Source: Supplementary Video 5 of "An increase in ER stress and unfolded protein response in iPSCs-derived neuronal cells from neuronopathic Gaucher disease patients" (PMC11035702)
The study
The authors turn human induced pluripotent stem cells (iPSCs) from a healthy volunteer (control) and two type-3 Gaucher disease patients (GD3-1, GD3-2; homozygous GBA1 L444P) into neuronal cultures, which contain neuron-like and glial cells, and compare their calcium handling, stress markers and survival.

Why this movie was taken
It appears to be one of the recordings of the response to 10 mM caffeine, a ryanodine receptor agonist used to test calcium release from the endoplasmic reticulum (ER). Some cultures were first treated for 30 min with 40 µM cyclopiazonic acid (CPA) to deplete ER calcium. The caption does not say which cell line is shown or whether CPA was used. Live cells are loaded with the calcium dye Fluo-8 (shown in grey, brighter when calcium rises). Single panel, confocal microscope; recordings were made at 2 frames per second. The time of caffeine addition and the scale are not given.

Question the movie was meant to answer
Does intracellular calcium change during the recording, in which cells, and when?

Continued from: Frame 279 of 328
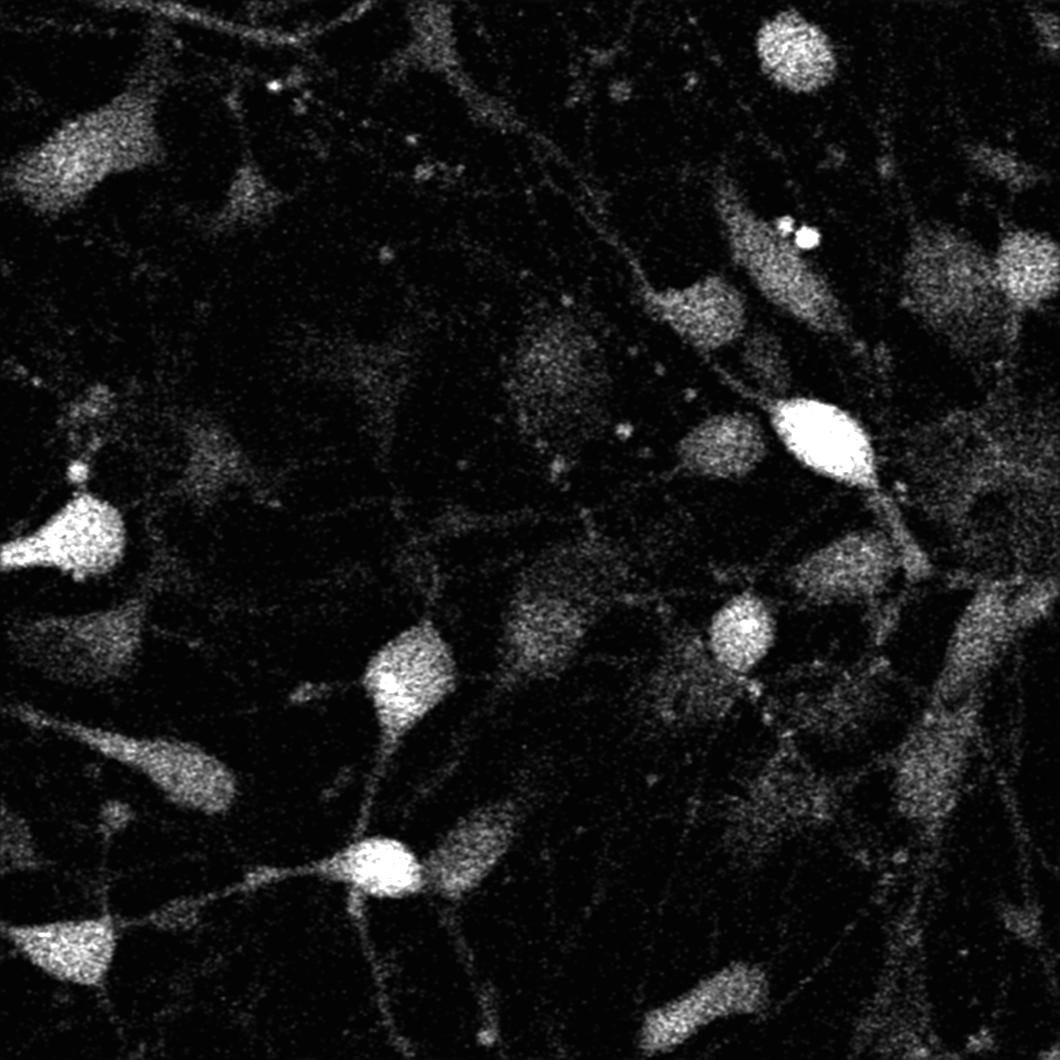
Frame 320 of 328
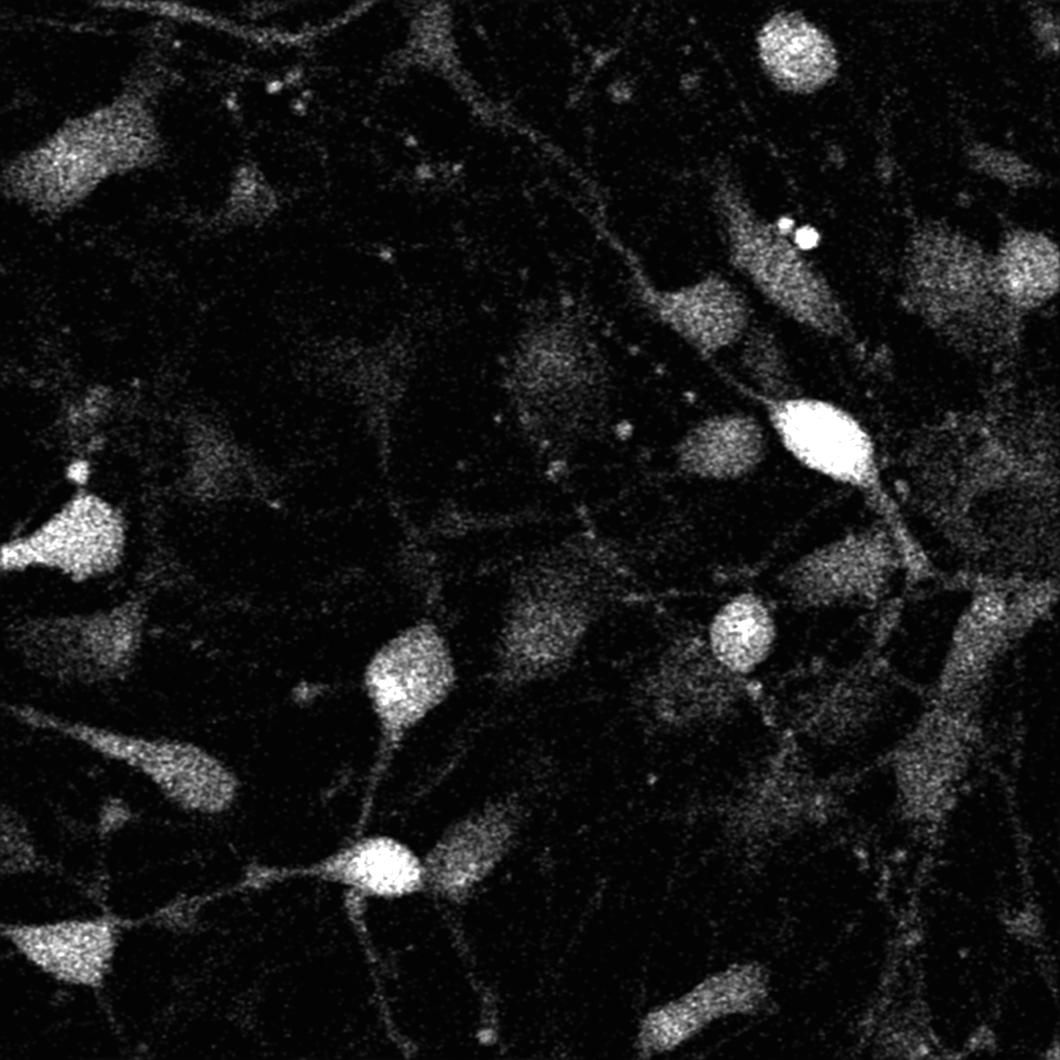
Most of the culture is now back near its resting calcium signal, and only the last heavily loaded cells are still clearing. Over these 20.5 s the flask-shaped cell dims by about another tenth and the dome-shaped cell slips below its starting brightness. The lower-left first responder barely changes, and the other somata hold nearly level without spikes or new recruits. Signals ending below rest, as in the dome-shaped and right-edge round cells, suggest that some dye loss, bleaching or focus change accompanies the clearance, so a small remaining calcium rise elsewhere could be masked. The recovery alone can't tell which cell line or CPA condition this is.

The lower-left cell keeps its continuous processes and spindle outline, as before its rise, so the early beading and rounding left no lasting deformation even though this cell is still brighter than at rest. The teardrop soma keeps its bright patch, which again favours local thickness or trapped dye over ongoing release.

The central spindle remains saturated more than two minutes after its rise. It retains its dye, so rupture is unlikely, but clipping still hides whether its calcium is falling.

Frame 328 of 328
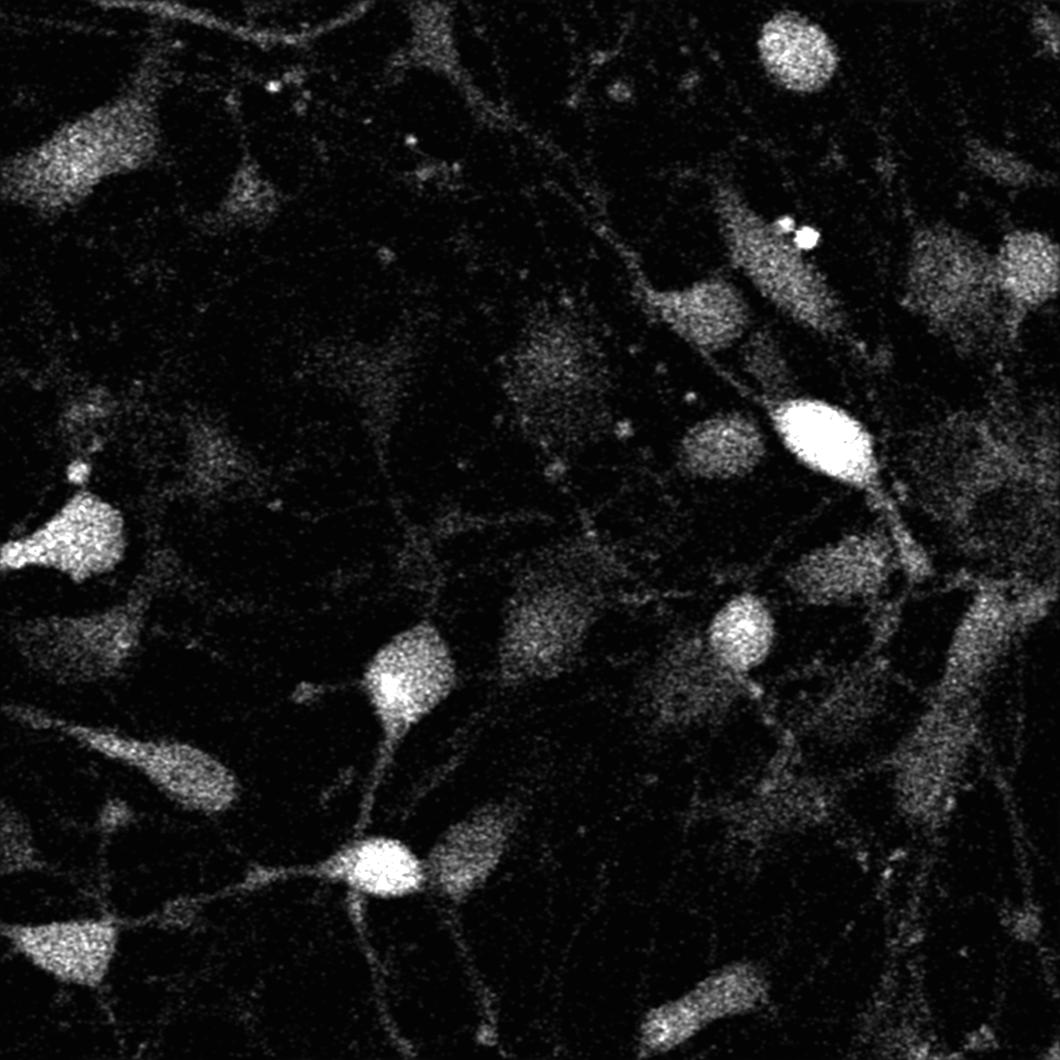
The culture ends with most cells near their resting calcium signal. Over these last 4 s no soma rises, falls or spikes beyond frame-to-frame flicker. The central spindle stays saturated with its dye retained, the lower-left first responder remains partly saturated, and the flask-shaped cell is still about a fifth brighter than at rest. The broad, probably glial cell's faint texture shifts only slightly, as a small focus change would produce.

Taken together, calcium did change. A few neuron-like cells rose first, about 9 to 12 s in. The broad cell and the other flat cells followed nearly together at about 15 to 18 s, then most neuron-like responders at about 20 to 31 s, before a slow decline that was nearly complete in most cells. The staggered, scattered onsets fit a shared bath stimulus, probably caffeine, acting on cells with different stores or thresholds. Release from the ER remains an inference, because calcium entry wasn't excluded, and neither the genotype nor CPA treatment can be read from this recording.

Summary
Resting cells keep cytosolic calcium low by pumping it into the ER and out of the cell. Caffeine opens ryanodine receptors, and pumps and exchangers then clear the released calcium. This mixed culture stayed quiet for about 8 s. A few neuron-like cells then rose sharply (9–12 s) as loose debris moved, probably when solution was added. Six flatter, probably glial cells followed almost together (half-risen at 15.5–17.5 s), and most neuron-like responders ramped up at 20–31 s. The culture as a whole peaked near 30 s at about twice its resting signal. From there it declined slowly and smoothly, without spikes, to 163.5 s.

Most responders end close to their starting brightness. The central spindle is still saturated, and the lower-left first responder and the flask-shaped cell remain visibly raised. The right-edge round and dome-shaped cells end below their start, so some dye loss, bleaching or focus change accompanies clearance. ER release by caffeine is the likely cause, but calcium entry wasn't excluded.

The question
Calcium does change, and for whether, where and when the movie answers clearly, though only in relative terms. Fluo-8 is steady until frame 17, and the first neuron-like cells saturate by frame 24. Frame 41 shows the early responders and the probably glial cells bright; frames 61 to 76 show the widest neuron-like response. Frames 197 and 328 show recovery in most cells, with the central spindle still saturated. A few cells, such as the upper-left oblong one, barely respond.

The mechanism is answered only in part: the time of addition is not marked, clipping hides the largest peaks, focus shifts, and cell identity, genotype and CPA treatment are unknown. Among the study's six recordings, whose conditions are unlabelled here, only this one and Video 3 show a widespread rise: about half and two fifths of somata exceed 1.5 times rest, against 7% or fewer in the other four. If solution was added in all six, addition alone is therefore not enough.

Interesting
1. The lower-left cell rounded and its processes beaded, then recovered over about 20 s while its calcium stayed high; the central spindle slimmed more slowly. The round cell at the top also changed shape before any calcium change, and neurites beaded in Video 6, where few somata responded. Flow, osmotic stress or a brief focus shift may therefore explain this better than calcium. Fairly sure. Test: add vehicle alone, with z-stacks and a calcium-insensitive volume dye.

2. The flat cells rose within about 2 s of one another, peaked at 18–23 s and had lost about 40–60% of their rise by 38 s, when many neuron-like cells were still near their peaks. Cell types may differ in stores, receptors or clearance. Sure of the timing, unsure of identity. Test: stain the same field for neuronal and glial markers, and block ryanodine receptors, IP3 receptors or purinergic signalling.

3. The central spindle stayed saturated while neighbouring somata recovered, suggesting sustained entry, weak extrusion or simply heavy dye loading, since it was already among the brightest cells at rest. Low confidence. Test: use a ratiometric or low-affinity dye, calcium-free medium, and a viability dye afterwards.

